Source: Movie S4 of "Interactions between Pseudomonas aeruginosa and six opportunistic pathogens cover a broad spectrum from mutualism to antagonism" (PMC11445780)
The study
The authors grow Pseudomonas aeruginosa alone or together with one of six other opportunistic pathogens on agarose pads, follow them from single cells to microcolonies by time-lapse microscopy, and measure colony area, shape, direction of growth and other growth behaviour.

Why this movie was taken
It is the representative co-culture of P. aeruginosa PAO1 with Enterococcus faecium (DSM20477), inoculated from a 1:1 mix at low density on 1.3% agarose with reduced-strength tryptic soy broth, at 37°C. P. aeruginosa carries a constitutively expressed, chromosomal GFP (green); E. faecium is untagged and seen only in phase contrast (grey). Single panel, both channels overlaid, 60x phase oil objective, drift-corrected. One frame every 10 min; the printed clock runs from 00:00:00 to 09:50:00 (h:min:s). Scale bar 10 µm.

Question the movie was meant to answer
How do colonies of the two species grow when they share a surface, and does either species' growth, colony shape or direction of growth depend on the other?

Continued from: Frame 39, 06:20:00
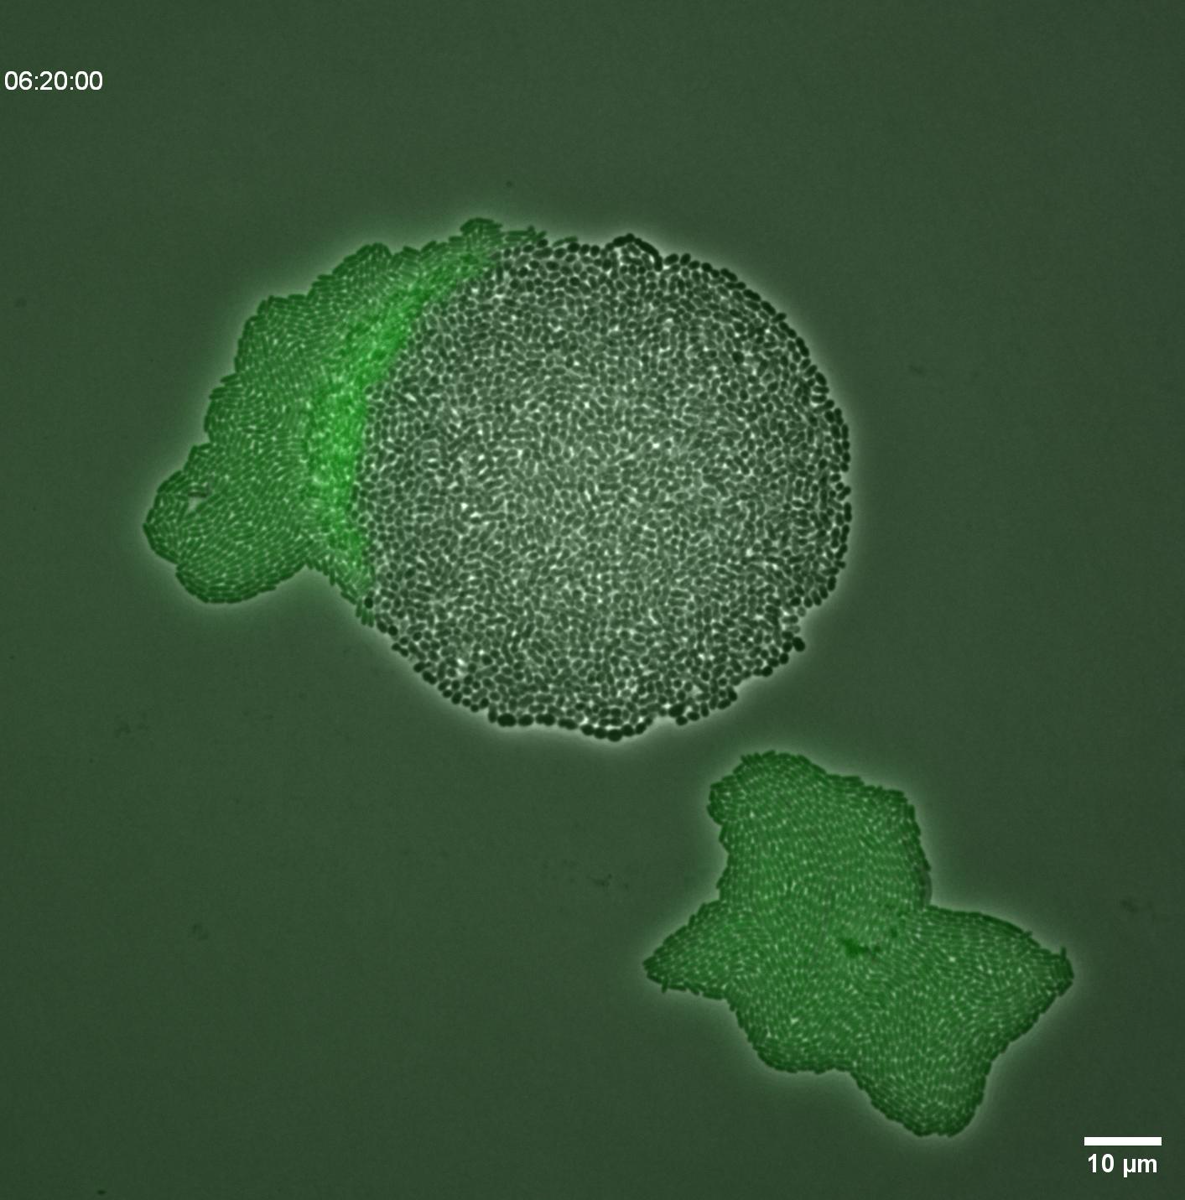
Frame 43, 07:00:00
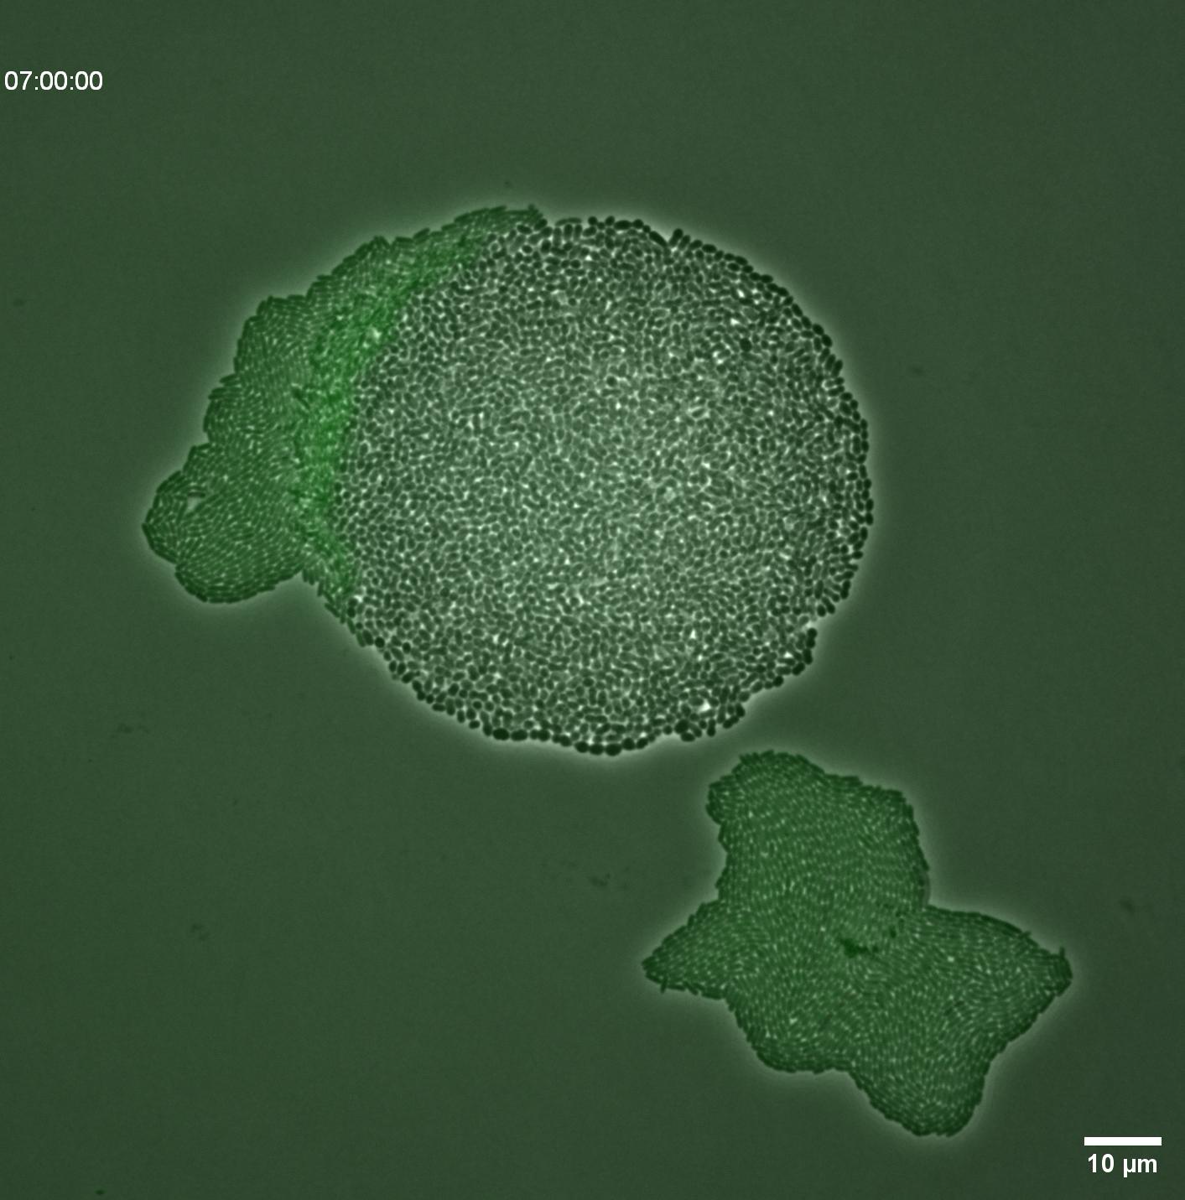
E. faecium is now running down too: its footprint grew about 1.15-fold in 40 minutes, the gain it previously made in 20. It advanced 2 to 2.5 µm into the near P. aeruginosa colony and about the same at its free edges, with most of the border's advance in the first 20 minutes. Because both fronts decelerate, shared nutrient depletion, crowding or its own acid are better explanations than rods pushing back, though the movie cannot separate them.

P. aeruginosa stays arrested with or without contact. The near colony's outer margin hardly moves, but its upper wedge is pushed outward and smoothed along the E. faecium rim. The lower-lobe hole has not spread.

GFP drops steeply in both colonies until about 06:40, leaving roughly a quarter of its 05:50 level in the far one, then levels off. The crescent is dimmer but still nearly twice as bright as the aligned sheet beside it, and short, disordered rod outlines now show there, supporting tilting and overlap. No widespread lysis is visible, so displacement rather than killing still fits best.

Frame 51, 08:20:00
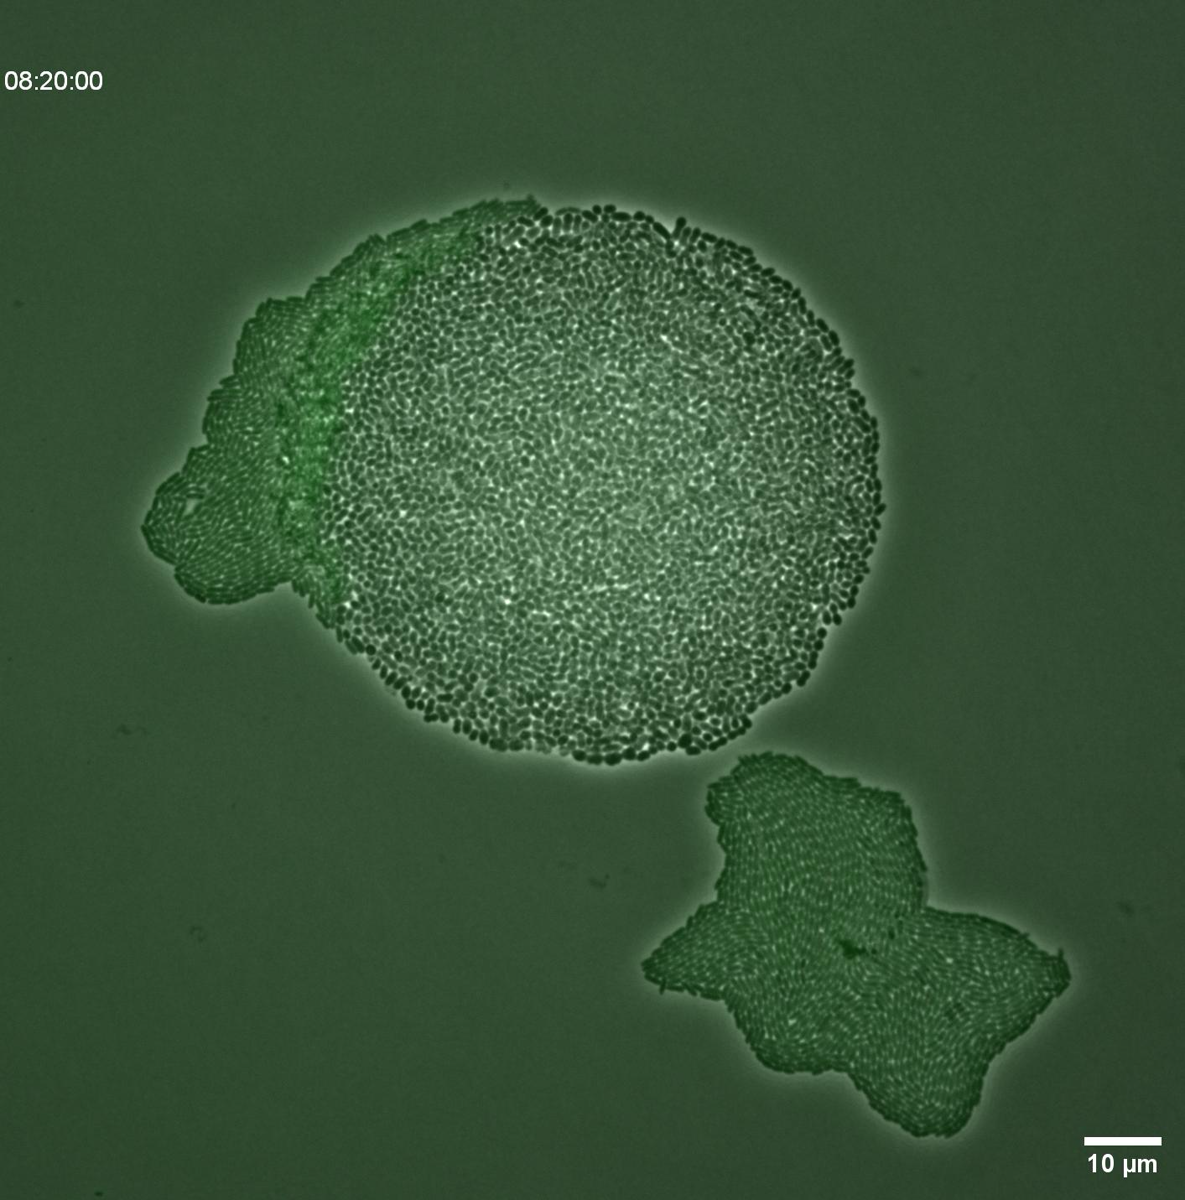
The whole community has now almost stopped growing, as E. faecium joins P. aeruginosa in arrest. The E. faecium footprint grew only about 1.1-fold in 80 minutes, with most of that gain by about 07:50. After that, its outline and most of its internal cell pattern barely change. It advanced 1 to 2 µm into the near P. aeruginosa colony and about as far at its free edges, so the rods did not halt it. A limit shared across the pad, such as nutrient exhaustion, or self-acidification fits better, though crowding may add to it.

Between 07:50 and 08:20, several neighbouring E. faecium cells on a free stretch of the rim turn pale and grainy, probably because they lysed. They lie far from the P. aeruginosa contact, so starvation, acid or self-lysis is likelier than attack by touch.

Before stopping, E. faecium filled the notches in its rim facing the far P. aeruginosa colony, yet about 3 to 4 µm still separates them. That colony's arrest therefore never involved contact.

The near colony's outer margin stayed fixed. In the fading GFP crescent, disordered rods and dark spots mark where it meets the flat sheet, probably tilted or upright cells, and the rods show no obvious lysis.

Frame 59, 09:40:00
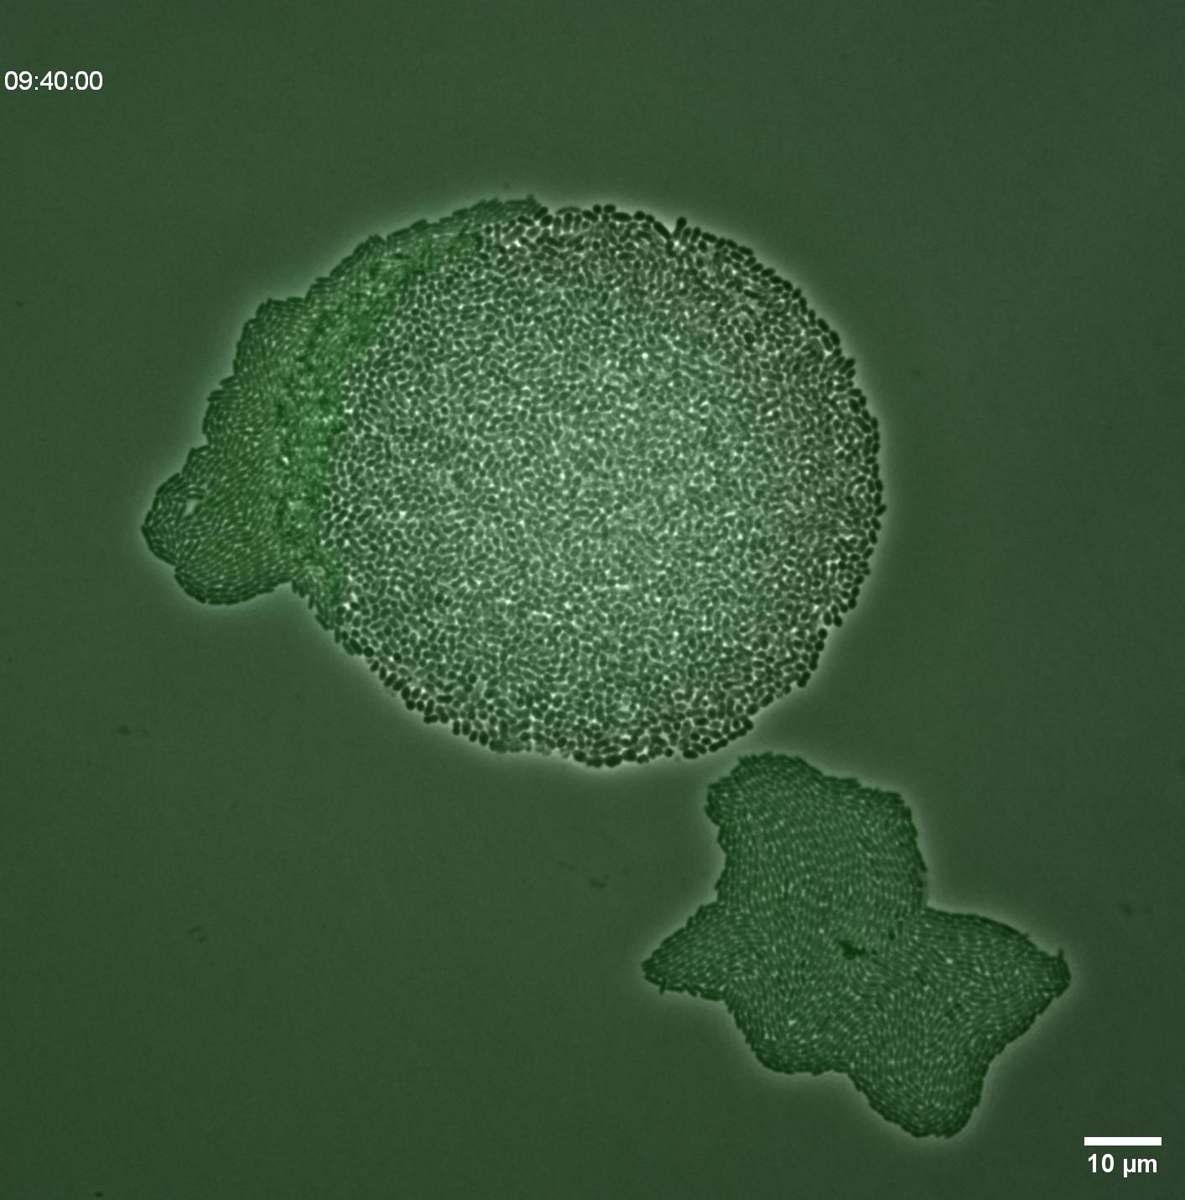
The community has settled into a shared arrest. Over 80 minutes E. faecium's footprint grew by no more than a percent or two, its border with the near P. aeruginosa colony did not measurably move, and most individual cells can be matched between the start and end. The border stops when E. faecium stops growing, which supports growth pressure, rather than motility or killing, as what displaced the rods. Pressed rods do not spring back, so friction, adhesion or packing probably holds the deformed arrangement in place.

P. aeruginosa does not regain ground or send rods outward, and the far colony remains separated by about 3 µm. About five hours after first contact, the tilted or disordered rods at the border are still there, without visible lysis. E. faecium, by contrast, is losing a few more cells: some on the rim facing the far colony have turned into pale outlines, while the cells lost earlier stay as ghosts. There is no such patch along the P. aeruginosa contact, which argues against killing by touch. Intact outlines elsewhere cannot distinguish dormant from dead cells. The crescent's GFP fades slightly further, which still does not report viability. Nutrient exhaustion and acid remain the leading, unseparated explanations for the arrest.

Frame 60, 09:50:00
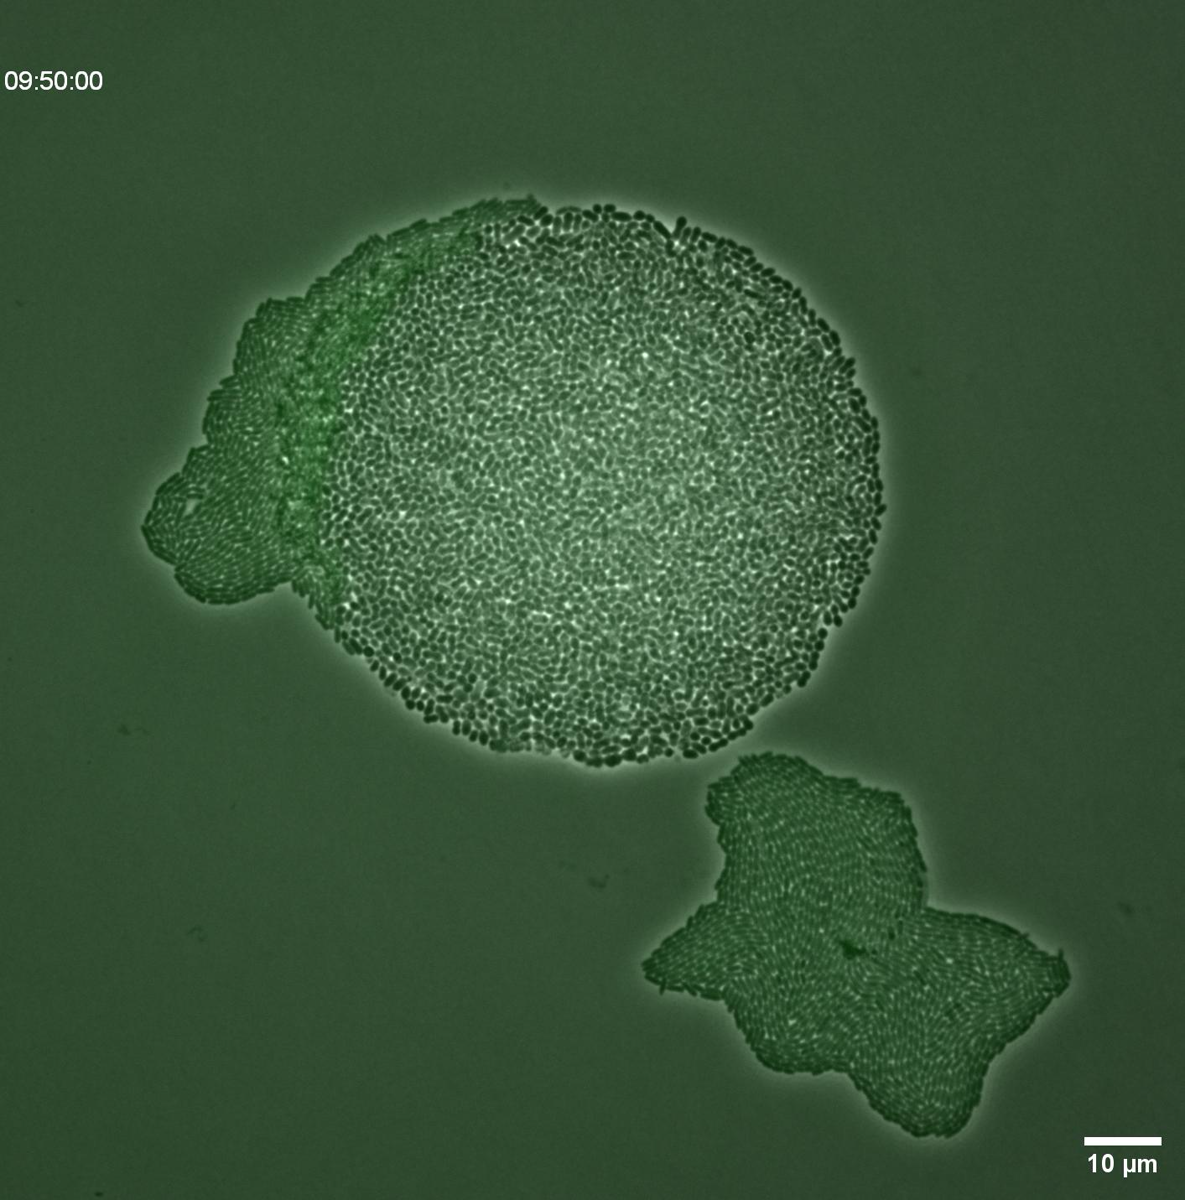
Neither species grew or moved measurably in these last 10 minutes: individual E. faecium cells along the free rim and just inside it keep their neighbours, the border with the near P. aeruginosa colony holds, and the gap to the far colony stays open. At their early rate, both species would have grown by roughly a quarter in this time, so the arrest is real, although one interval cannot show whether the intact cells are dormant or dead.

Across the movie, contact reshaped the near P. aeruginosa colony and cost it roughly 30% of its peak footprint, while growth arrest also came to the colony that was never touched. That does not clear E. faecium of a chemical effect, since small molecules such as lactic acid cross tens of micrometres of agarose within seconds to minutes and could reach both. The related E. faecalis antagonizes P. aeruginosa through lactic acid and iron competition when iron is scarce [PMC13192264]. Separating such an effect from nutrient depletion would need P. aeruginosa grown alone.

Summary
Both species grow here as surface colonies that spread by division and pushing, with no visible crawling. *P. aeruginosa* rods elongate side by side, so compressed bundles fold and merge into lobed, aligned sheets. *E. faecium* ovococci turn easily and fill gaps, building a nearly round colony; its central cells overlapped between about 03:00 and 03:40, then mostly resolved as one layer.

Both grew fast at first, doubling about every 30 to 35 minutes. Within 20 minutes of 03:40 both *P. aeruginosa* colonies slowed about eightfold, and by about 06:00 they had almost stopped, while *E. faecium* kept expanding. It touched the near colony by about 04:30, pressed its flank concave by 05:10, and took surface from it until about 07:40, leaving it about 30% smaller than its peak. Squeezed rods probably tilted or overlapped in a bright GFP band along the border, while others trailed around the *E. faecium* rim. *E. faecium* had almost stopped by about 07:50, ending about 74 µm wide. The far *P. aeruginosa* colony was never touched. After 07:50 a few *E. faecium* rim cells, away from the contact, turned pale and probably lysed; rods showed no obvious lysis.

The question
The movie answers this partly. *P. aeruginosa* growth and folding looked alike near and far from *E. faecium* before contact (03:20), so its irregular shape seems intrinsic. Colony centres hardly left the founders' positions (00:00 to 03:20), giving no evidence of directed growth. After contact, shape clearly depends on the neighbour: *E. faecium* dents and displaces the near colony, while the far one keeps its outline (05:10, 07:00, 09:50). *E. faecium* stays nearly round and, after early resistance, advances almost as far into the rods as into free space. Whether it slows *P. aeruginosa* through diffusing products cannot be judged without monocultures, and one field with three colonies gives no replication.

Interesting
1. *P. aeruginosa* slows abruptly at about 03:40 and stops roughly two hours before *E. faecium*, whether touched or not. Similar breaks occur at other times in the study's *B. cenocepacia*, *S. aureus* and *E. coli* co-cultures, so the break is not peculiar to *E. faecium*. Oxygen or nutrient depletion, acid, or shorter cells could explain it. Lactic acid helps *E. faecalis* antagonize *P. aeruginosa* when iron is scarce [PMC13192264]. Monoculture pads, buffered agarose, a pH dye and *E. faecium* supernatant would help separate these.

2. Rods at the border become disordered and brighter, and stay so after pushing ends; a small patch at the untouched colony's centre looks the same from 05:40. Growth pressure may tip rods upright, as it lifts *E. coli* into a second layer at colony centres and collision sites [PMC4208374], and adhesion may hold them there. Displacement is certain; tilting is probable. Confocal stacks, pads of different stiffness, and pilus or matrix mutants would test this, with a viability stain to check for death.

3. GFP collapses in both colonies between about 05:50 and 06:40, losing about three quarters of its signal in the far one, just as spreading ends. The faint signal over *E. faecium* does not fall, so a dimmer lamp is unlikely, and arrested *P. aeruginosa* in the *B. cenocepacia* and *S. aureus* movies fades more slowly. Acid quenching would fit, but bleaching without new synthesis remains possible. Varying exposure, adding a pH-insensitive reporter, and transferring the arrested community to fresh buffered medium would help distinguish them and test for regrowth.

